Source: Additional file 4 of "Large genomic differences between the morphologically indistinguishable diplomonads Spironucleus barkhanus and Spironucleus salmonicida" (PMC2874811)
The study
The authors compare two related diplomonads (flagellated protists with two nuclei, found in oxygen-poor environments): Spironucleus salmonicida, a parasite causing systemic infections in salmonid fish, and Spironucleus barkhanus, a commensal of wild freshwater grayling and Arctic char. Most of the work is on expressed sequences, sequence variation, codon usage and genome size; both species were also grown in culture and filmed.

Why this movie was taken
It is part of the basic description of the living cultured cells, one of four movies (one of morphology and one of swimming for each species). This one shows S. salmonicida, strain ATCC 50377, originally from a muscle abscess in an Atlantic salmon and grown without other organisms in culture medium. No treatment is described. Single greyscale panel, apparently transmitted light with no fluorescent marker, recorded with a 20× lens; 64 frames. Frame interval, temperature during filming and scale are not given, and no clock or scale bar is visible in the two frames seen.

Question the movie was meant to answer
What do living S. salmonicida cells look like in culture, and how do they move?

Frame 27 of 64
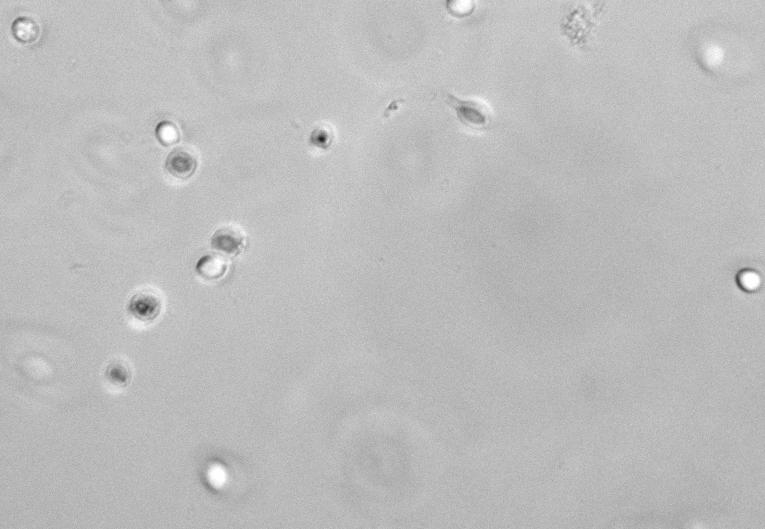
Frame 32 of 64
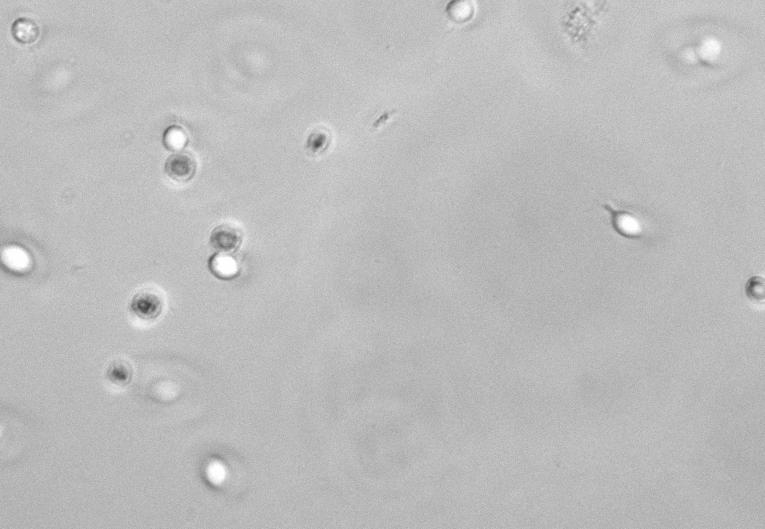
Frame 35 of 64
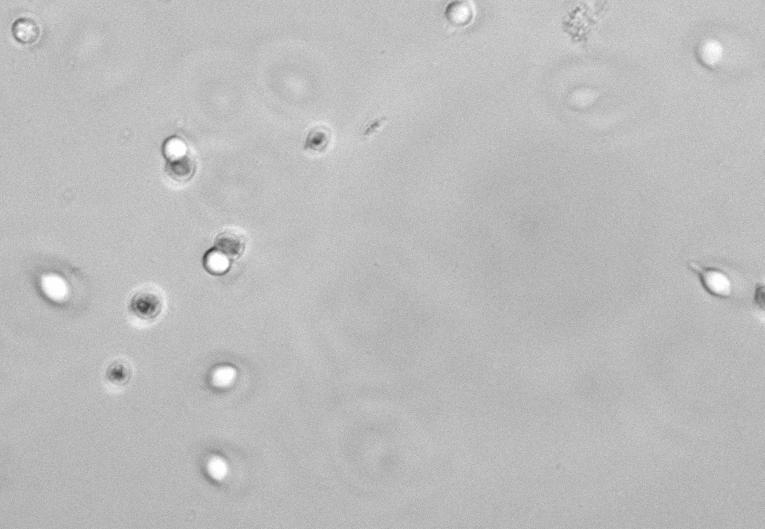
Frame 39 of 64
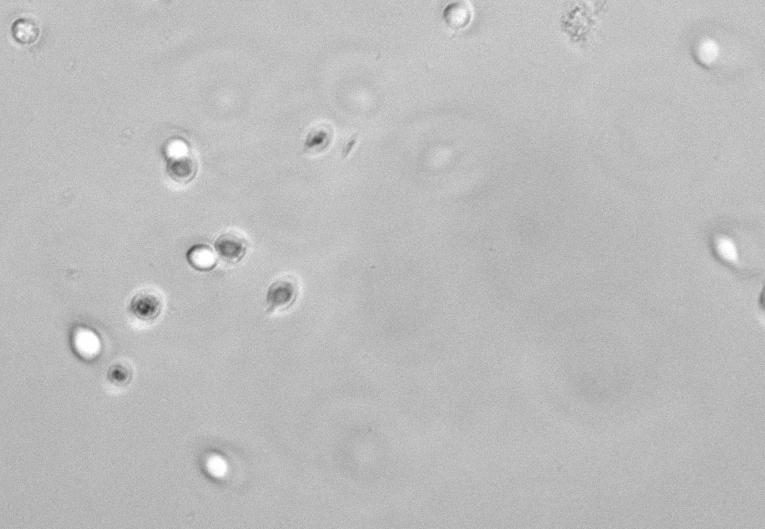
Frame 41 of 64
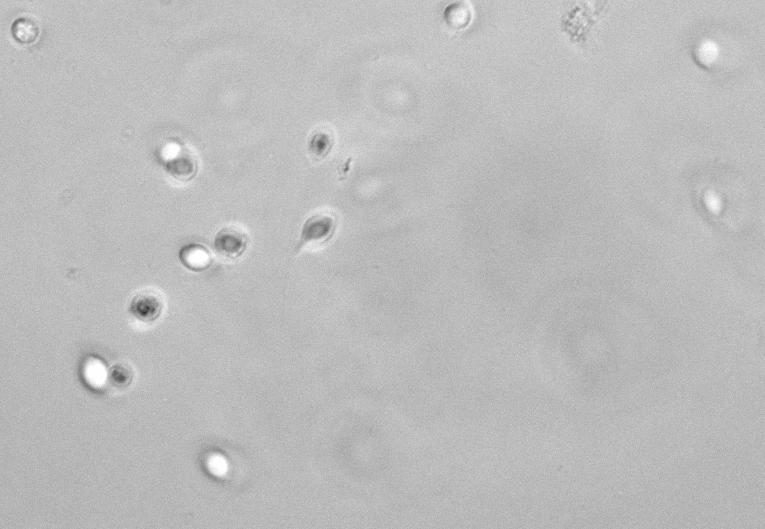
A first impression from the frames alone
Particle is drawn toward a held cell, swept past its side, and stops translating about when the cell swims off. Seen: the particle shifts little in frames 1-22 and is nudged by a swimmer around 24-26. It then moves steadily toward the small cell, apparently faster as it nears (about 33-40), and bends past the cell's side (39-41). The cell leaves at 41-42. From about 42 to 64 the particle turns in place with almost no net travel, even though a stalked swimmer passes close by at 41-44. The notes dismissed flagellar flow because small jiggles continued, but the net drift did end. Around frames 35-39 the cell's taper appears to point away from the particle, so its front faced it. Established: a held cell whose front flagella drive fluid rearward should draw particles toward its front and past its sides. Inference: this settled cell was making a current, which could bring in nutrients. If its front was free, it was held by the tail or recurrent flagella, against the anterior-attachment idea in the notes.

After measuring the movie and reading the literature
Held fish parasite draws particles toward itself
Around one stationary but active swimming parasite, two of two specks that came near drifted toward it from different sides, as if the held cell were moving the fluid around it, although that cause was not tested.

What could not be tested comes first: the file has no bead flow map, no particle heights, no resolved flagella and only one release. The cause of the motion is therefore inferred, for one cell.

Spironucleus salmonicida normally swims fast. Here one small cell stays put for 41 frames while active: its image changes about twice as much per frame as three settled single cells (a touching pair is similar to it). The first reader saw a rod-like particle drawn to it, swept past, and left still when the cell departed.

The motion is real. The rod drifts slightly away in frames 1-5, hardly moves at about 98 px in frames 8-18, and is displaced by a passing swimmer at 24-25. It then heads within about 16 degrees of the cell at 4.6 and 6.5 px/frame, and at 14 px/frame as it bends round the side. It moves outward by frame 41; the cell has gone by 42. In 48-64 its net travel is 0.06 px/frame.

The strongest new evidence is a second, smaller speck. In frames 13-26 it approaches the same cell from the upper left, whereas the rod came from the upper right, closing from 71 to 24 px with 12 of 13 steps inward. So 2 of 2 nearby tracers converged on this cell, while a speck 83 px from a quiet settled cell did not approach in 60 frames. This is local convergence, not bulk drift.

Several measurements go against a simple pump. The rod was slower at 98 px than its later trend predicts. The speck's speed is roughly flat with distance, and it stalls at 25-28 px. The rod slows about a frame before the cell is visibly gone, and two swimmers cross at 39-43. Later stillness may include settling on glass, though the rod was still mobile at 42-47. A point force above a wall allows too wide a range to test the idea.

The cell's taper points away from the rod in frames 31-40, which mildly favours a free front, but the cell is often end-on. Which end is held is open, and nothing shows feeding.

None of the 3 other movies shows it. Particles around a round S. barkhanus cell give no consistent inflow, and the 40x S. salmonicida movie has too few tracks. The source paper, as searched, mentions only swimming. The nearest paper opened, PMC12423646, describes feeding currents of attached free-living flagellates as known physics; flagellar currents have been proposed in attached Giardia. My searches of open papers found no description for Spironucleus. This is most likely a new case of a known effect, resting on one cell and two tracers; beads around many held cells would settle it.

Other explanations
1. Passing swimmers' wakes: about 12% as the main cause. They explain the step at 24-25, the shifts at 42-47 and perhaps part of 39-41; they do not easily explain two steady multi-frame approaches aimed at one cell. 
2. Invisible thread or flagellum towing the particles: about 4%. It would have to reach two particles 70-78 px away and let one go round the side. 
3. Bulk flow or stage drift: about 2%. Fixed cells and a distant speck do not share the motion. 
4. Motile particle: about 1%. The rod is inert in 48-64; the speck's later fate is unknown. 
5. Sticking to glass: perhaps 30% as a contributor to the stillness at 48-64 (the first reader's own refuter, not excluded there); not at 42-47, when the rod still moved. It does not explain the approach.

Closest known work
Nearest: PMC12423646 (opened), a review stating that many free-living flagellates attach while foraging and make a feeding current well described by a point force above a no-slip wall. Same: held cell with inward flow. Differs: free-living foragers; in my search of its text for diplomonad, Hexamita, Spironucleus and Giardia no passage on them appeared. 
PMC3150270 (passages opened): Giardia attachment; discusses a proposed ventral-flagella current and finds beating not directly required for attachment. Differs: suction by a disc, which Spironucleus lacks (established knowledge). 
PMC3916229 (passages opened): S. salmonicida genome; no attachment or current behaviour in the passages returned. 
PMC5215566 (abstract only): measured flows around biflagellates. 
PMC11145212 (not available): excavate foraging, known to me here only as a title in the review's references; it may be closer. 
Left as new: one example in a parasitic diplomonad.

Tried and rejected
First automatic tracker jumped to swimmers; replaced by seeded, bounded tracking. Patch registration was spoiled by passing cells, so stage jitter was judged from held cells and template landmarks (mostly 0-1 px in clean frames). Looked for inflow in S1 and S2: no consistent sign. Point-force model fits too wide a range of heights to test anything. Swimmer speeds in a check were placed by hand and are rough. The general claim that held cells of this species pump fluid is not made: only one active held cell had tracers.

